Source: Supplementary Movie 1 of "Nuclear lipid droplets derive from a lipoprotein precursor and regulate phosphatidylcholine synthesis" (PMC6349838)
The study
The authors use cultured human hepatocarcinoma cells (Huh7) and other cells to ask where lipid droplets in the nucleus come from and what they do. Droplets seen in the nuclear area can lie free in the nucleoplasm or inside the lumen of the type I nucleoplasmic reticulum, an intranuclear extension of the inner nuclear membrane.

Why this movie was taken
To follow individual nuclear droplets and the membrane in a living cell. Huh7 cells were treated with oleic acid plus tunicamycin (which causes ER stress) for 48 h. Green: lamin B receptor (LBR; probably EGFP-LBR), a protein of the inner nuclear membrane and its intranuclear extensions. Red: lipid droplets (dye not stated for this movie). Single panel, confocal; a white arrow marks the droplet of interest. The printed clock runs from -42 to 38 min, about 2 min per frame; what time 0 marks is not stated. Scale bar 10 µm.

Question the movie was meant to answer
How do the marked droplet and the LBR signal near it behave over time?

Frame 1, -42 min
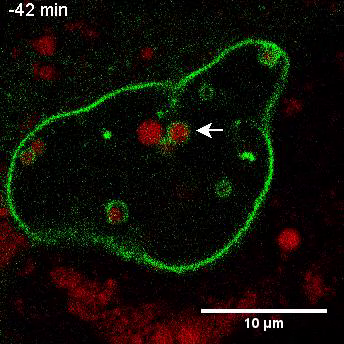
The nucleus of this Huh7 cell holds lipid droplets in two apparent settings, some wrapped in inner nuclear membrane and some bare. LBR, which binds lamin B and chromatin, normally concentrates in the inner nuclear membrane, so it traces the lobed nuclear rim and any extension of that membrane inward. Hepatocytes are specialised to load lipid into the ER lumen for lipoprotein secretion, and that lumen is continuous with the perinuclear space and the type I reticulum. Oleic acid supplies fat for triglyceride, while tunicamycin blocks N-glycosylation and stresses the ER, which probably favours lipid retention in the lumen. The movie can test whether an enclosed droplet stays enclosed or its membrane changes.

Now the marked droplet, about 1.7 µm across, carries a faint, grainy LBR rim, whereas its slightly larger neighbour has almost none and may lie free in the nucleoplasm. Patchy LBR between them and toward the nuclear cleft suggests local membrane connections. Elsewhere a small droplet sits off-centre within a wider LBR ring, as expected for a droplet in a lumen, and other rings show little lipid in this plane. One optical section cannot exclude double-membrane invaginations holding cytoplasmic droplets. Abundant droplets also fill the surrounding cytoplasm.

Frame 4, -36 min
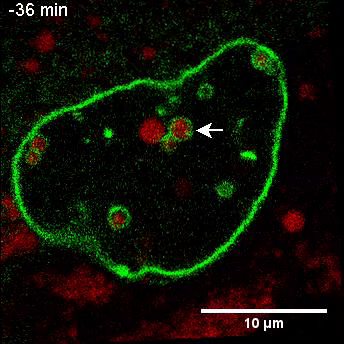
The marked droplet stays enclosed: its LBR coat persists through these six minutes and now reads as a more continuous ring, so the droplet probably still lies within an inner nuclear membrane extension. A small shift in the optical section could account for the clearer ring, so it is not evidence of new membrane or recruited LBR. The larger neighbour remains bare, and the small droplet beneath the pair has a thin LBR outline, suggesting it is enclosed too.

The envelope is more mobile than this cluster. The cleft and the indentation on the opposite flank flatten, while a fold with concentrated LBR appears by -40 min on the side facing the lipid-rich cytoplasm and persists. Cytoskeletal forces or crowding by droplets may deform it, though nuclear tilt would look similar. The droplets largely keep their arrangement, perhaps held by surrounding chromatin or membrane links. The LBR patches near the cleft remain, but no continuous stalk to the rim is resolved.

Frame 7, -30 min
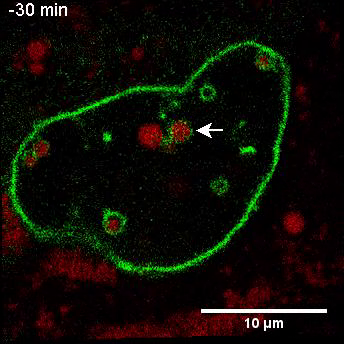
The marked droplet is still at least partly enclosed, but its LBR coat now looks patchier, with gaps between grains where the -36 min ring was nearly continuous. The nuclear rim also appears dimmer, so bleaching or a small focus shift could explain much of this; it is not yet evidence that membrane or LBR is being lost. The bare neighbour stays bare, and LBR persists in the space between the two droplets.

The other enclosed droplet, toward the lipid-rich cytoplasm, stays within its wider LBR ring, resting against one side. That fits a droplet in a roomy lumen. Two lipid-poor LBR profiles now show clearer hollow centres, suggesting the optical section is crossing rounded membrane compartments nearer their middles.

The envelope continues to deform: the cleft sharpens again, while the LBR-rich fold on the opposite side largely smooths by -30 min. LBR haze briefly spans much of the space from the cleft to the nearby patches at -32 min, perhaps obliquely cut membrane, but still no continuous stalk reaches the droplet.

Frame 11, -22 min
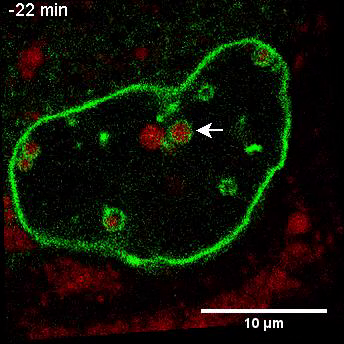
The marked droplet keeps its inner nuclear membrane coat: the LBR grains again form a nearly complete ring, so the patchiness at -30 min was not lasting loss of LBR. The rim and faint cytoplasmic LBR signal brighten as well, which argues for a focus or signal fluctuation rather than the bleaching I suggested. The larger neighbour remains bare.

The membrane between cleft and cluster is now more convincing. LBR haze reaches inward from the cleft by -26 min, and by -22 min it almost joins brighter patches just above the two droplets. This probably is a type I reticulum branch running partly through the optical section, although a short gap remains and a deeper envelope fold could look similar.

The envelope keeps remodelling: the flank facing the lipid-rich cytoplasm flattens, while the opposite flank develops a sharp kink. Enclosed droplets, including the pair beside the rim, keep their LBR outlines throughout, so these compartments withstand the deformation.

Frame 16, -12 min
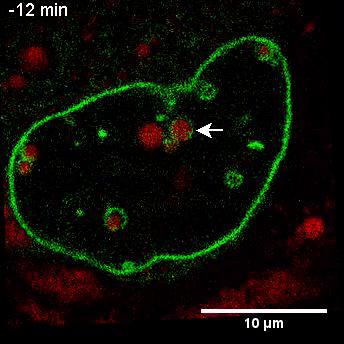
A second droplet appears to be losing its inner nuclear membrane coat. The larger of the rim-associated pair, outlined by LBR until -22 min, becomes bare on its nucleoplasm-facing side step by step from -20 min, and by -12 min that face is near background while LBR remains between it, its partner and the rim. The partner keeps its coat in the same optical section, so general bleaching or focus loss would not explain this. Its compartment has probably opened, although a droplet rolling within one-sided membrane would look similar.

The marked droplet stays mostly enclosed. Its coat is patchier than before, thinnest toward the cleft and narrow lobe at -18 and -12 min, but nearly complete again at -14 min; LBR persists beside the bare neighbour, the small droplet below and on the opposite side.

The proposed reticulum branch from the cleft is less secure: its patches shrink from -20 min, and although haze returns by -14 min, it still does not clearly reach the droplet. The envelope relaxes its kink by -14 min while a step sharpens on the flank facing the lipid-rich cytoplasm, beside a persistent LBR-rich knot. As the cleft rim shifts, it nearly touches a lipid-poor LBR ring; fusion is not shown.

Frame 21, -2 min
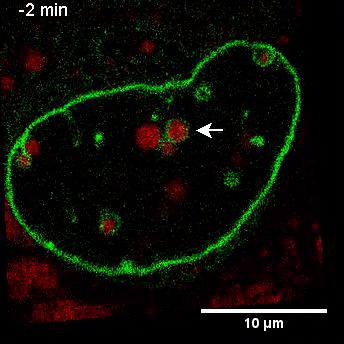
The marked droplet keeps its inner nuclear membrane coat: LBR grains lie around most of it through -2 min, thinnest toward the cleft and narrow lobe, and the coverage does not decline over these ten minutes. The small droplet below looks less covered at -2 min, but one weak frame cannot show that it has lost its membrane. The larger neighbour stays bare.

By contrast, the larger rim-associated droplet finishes losing its coat. LBR still lines its faces toward its partner and the rim until -6 min, then shrinks, and by -2 min its outline is almost bare. The partner remains coated. This ordered loss, ending at the contact with neighbouring membrane, fits a compartment that opened and drew back, leaving the droplet at the nuclear periphery.

The link to the cleft weakens. LBR runs from the cleft to the spot above the cluster at -10 min, then thins from -8 min to a couple of small spots, while the rim sharpens into a clean line. A branch or fold probably left the optical section, though retraction is possible. The lipid-poor ring touches the cleft rim around -8 min and then separates, so it did not fuse stably with the envelope.

The step on the flank facing the lipid-rich cytoplasm smooths by -6 min, yet its LBR-rich knot remains, suggesting a more stable fold.

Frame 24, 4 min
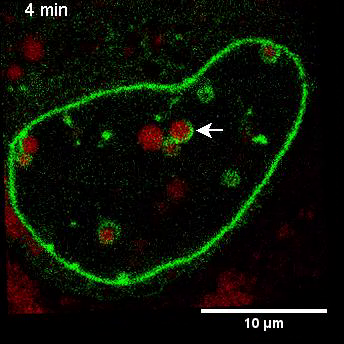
The inner nuclear membrane around the marked droplet becomes one-sided, and the change starts abruptly. At -2 min LBR grains lay around most of the droplet; by 0 min, within one two-minute interval, the face toward the bare neighbour and cleft is nearly bare. From 2 to 4 min LBR brightens into a crescent on the opposite side, continuing toward the small droplet below. The total LBR around the droplet does not fall meanwhile, so the coat gathers rather than disperses or bleaches. The enclosing membrane has probably opened on one face and is drawing back, exposing the droplet to nucleoplasm, but no break is resolved; LBR moving within intact membrane or droplet rotation could look similar. The droplet's lipid profile keeps its size, which argues against the optical section simply leaving it.

The roomy compartment keeps its LBR ring and off-centre droplet, and the smaller rim-associated droplet keeps its coat, so coat loss is not general. The small droplet below again shows LBR, so its weak coat at -2 min was temporary.

The envelope bulges about 1 µm toward the lipid-rich cytoplasm, keeping its LBR-rich knots. A short LBR strand reappears below the cleft without clearly reaching the droplet.

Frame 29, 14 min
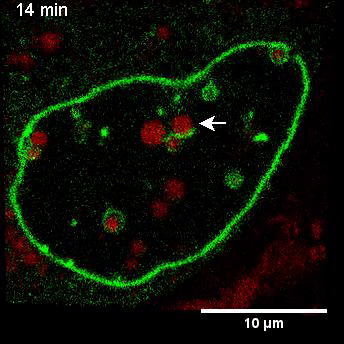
The marked droplet is now bare on most of its outline, and the inner nuclear membrane that coated it has probably drawn back to one side. The LBR crescent still hugs the face away from the bare neighbour at 6-8 min, slides toward the underside by 10-12 min, and at 14 min is a short, flatter band between this droplet and the small one below. The LBR around the droplet stays about as strong in total while it covers less of the edge, as expected if membrane is gathering into a smaller sheet. This strengthens the case for an opened compartment releasing its droplet into the nucleoplasm. Rotation of a droplet with LBR on one side remains possible, and deeper bare droplets sharpening into view indicate some focus shift.

The roomy compartment keeps its ring and off-centre droplet, so other coats persist. The LBR spur on the rim between the cleft and the rim-associated pair now extends as a strand about 2 µm into the nucleus, clear at 8-10 min, and is probably another reticulum branch coming into the section.

The envelope dents beside the rim-associated droplet pair by 14 min. An LBR gap also appears in the rim near the enclosed droplet at the narrow lobe, but one frame cannot distinguish rupture from a fold leaving the optical section.

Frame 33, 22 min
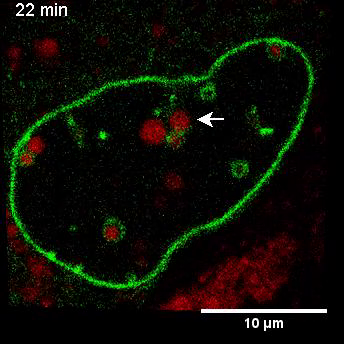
The marked droplet stays exposed, and its former inner nuclear membrane coat shows no sign of re-forming. The LBR band beneath it persists through 18 min, then breaks up, and by 22 min the remaining grains mostly surround the small droplet below. The retracted membrane may now belong mainly to that neighbour's compartment, although LBR dispersal would look similar, since the LBR around the marked droplet falls by about half after 16 min. The marked droplet has not drifted away: its centre stays about 2.3 µm from the bare neighbour's, as before the change. Chromatin or residual membrane contact probably confines it.

LBR reaches down from the cleft at 18-20 min but returns to separate spots, while the strand from the rim between the cleft and the rim-associated pair becomes more continuous, strengthening its reading as a reticulum branch. Faint lipid signal lies along this strand, strongest at 20 min, so it may hold a little lipid in its lumen.

The envelope gap at the narrow lobe closes by 18 min, so it was not lasting rupture. By 22 min the cleft sharpens and the flank facing the lipid mass indents, giving the nucleus a waist. Droplet crowding or cytoskeletal force may contribute, but fading deeper droplets suggest a concurrent focus shift or nuclear tilt.

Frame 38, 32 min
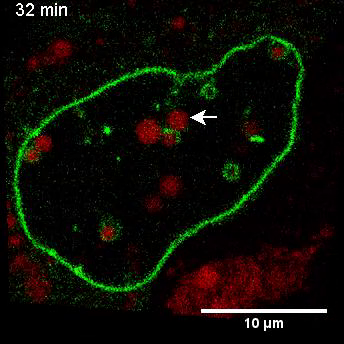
The marked droplet remains outside its former inner nuclear membrane coat: no LBR ring re-forms in the ten minutes to 32 min, about half an hour after the coat became one-sided. That persistence supports lasting exposure to nucleoplasm. LBR grains stay with the small droplet below, still reaching its far side at 26-30 min; by 32 min they gather into a band on the side facing the larger pair and a short arc on one flank, while the far face looks bare. One frame cannot show whether this coat is opening too. The three droplets still do not disperse.

The strand from the rim between the cleft and the rim-associated pair, which looked like a strengthening reticulum branch, breaks into separate spots by 26 min and fades; it fragmented or left the section. LBR haze at the cleft returns at 28 and 32 min, again reaching scattered patches above the cluster, so a branch there probably persists mostly out of plane.

The waist sharpens around 26-28 min, then relaxes, while the cleft broadens and the narrow lobe turns angular. A gap of about 2 µm separates the waist from the lipid mass, so direct droplet pressure looks less likely than I suggested; cytoskeletal pull or nuclear tilt remains possible.

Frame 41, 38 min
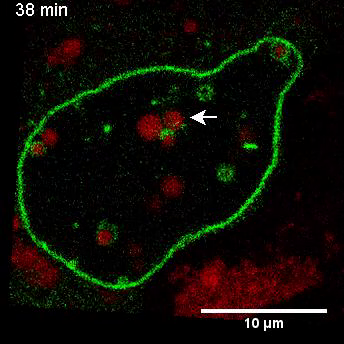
The marked droplet ends the movie without an inner nuclear membrane coat, so its exposure lasts more than half an hour. LBR stays concentrated at the junction with the small droplet below, with only a speck on the marked droplet's underside at 36-38 min. This best fits a reticulum compartment that opened and left residual membrane behind, although no break was resolved and out-of-plane membrane could remain. In other work, exposed nuclear droplets bind CCTα, which promotes phosphatidylcholine synthesis [PMC8846306]; this movie does not test that.

The small droplet now seems to lose its own coat. Its far face stays bare from 34 to 38 min while LBR collects at the junction, the same one-sided pattern the marked droplet showed earlier. With only a few minutes of observation, opening of its compartment is likely but not established.

The roomy compartment still has LBR on the side away from its droplet, but LBR becomes weak around the droplet's outer face over 34-38 min. This face has flickered before, so opening is not shown. The bright LBR bar beside the dim droplet persists, probably a flattened membrane sheet seen edge-on.

The narrow lobe pinches from 34 min as its flank moves inward, yet the bare cluster stays together. The cleft haze clears again by 38 min, leaving its branch unproven.

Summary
Liver cells can load triglyceride into the ER lumen, which is continuous with the perinuclear space and the type I nucleoplasmic reticulum. A droplet in that reticulum should therefore be wrapped in inner nuclear membrane, traced here by LBR. From -42 to -2 min the marked droplet, about 1.7 µm across, kept an LBR coat. The coat was grainy, and its patchiness, as at -30 min, reversed. Between -2 and 0 min the face toward the bare neighbour lost its LBR, and by 4 min LBR formed a bright crescent on the opposite side, without a fall in total. By 14 min it was a short band beside the small droplet below, and the coat did not re-form by 38 min. The compartment probably opened, leaving the droplet in nucleoplasm with residual membrane nearby. The three clustered droplets stayed together. A second droplet, the larger of the rim-associated pair, lost its coat earlier, between about -20 and -2 min. The envelope meanwhile kept deforming, through a kink at -22 min, a waist at 22 min and a pinched lobe at 38 min, without lasting rupture. A reticulum branch from the cleft remains unproven.

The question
The marked droplet starts with LBR around it and ends without that coat, while LBR persists on one side, at its junction with the small droplet. The movie shows this change clearly: compare -42, -22 and -2 min with 0, 4, 14, 22 and 38 min. Time 0 probably marks the onset of coat loss. The movie only partly answers whether the droplet escaped from the reticulum lumen into nucleoplasm. The abrupt start, the gathering of LBR and its lasting absence favour opening, and the droplet's unchanged lipid profile makes focus shift a poor sole explanation; but no membrane break is resolved. In a single plane, droplet rotation or LBR moving within intact membrane could contribute. A companion movie supports accessibility: perilipin-EGFP, absent from another LBR-ringed droplet at -2 min, rings it from 0 min as its LBR ring fades. In other work, lumenal droplets in Huh7 cells enter the nucleoplasm through disrupted reticulum membrane [PMC8846306]. The marked droplet's origin in the ER lumen and its later function are not shown.

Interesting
1. Coat loss recurs. The larger rim-associated droplet becomes bare first on its nucleoplasm-facing side, by -12 min, then almost everywhere by -2 min, while its smaller partner in the same plane stays coated. The small droplet below the marked one has a bare far face from 32 min. The roomy compartment weakens around its droplet's outer face late, but that face fluctuates. Confidence that LBR coats are lost is high for the rim droplet, moderate for the small one and low for the roomy one; rupture is inferred. Volumetric imaging with a luminal marker, then correlative electron microscopy, would test it.

2. The exposed droplet stays in its cluster for over 30 min, its centre about 2.1-2.5 µm from the bare neighbour's. Chromatin confinement or residual membrane tethers could hold it. Confidence is high for the behaviour, low for the cause. Tracking with labelled chromatin, or cutting the LBR-rich junction by laser, could separate these.

3. Several LBR rings keep little visible lipid throughout. They may be empty lumens, sites of future droplet growth or double-membrane invaginations. Confidence is moderate that they are membrane compartments, low for their type. Luminal, cytosolic and nuclear-pore markers would distinguish them.

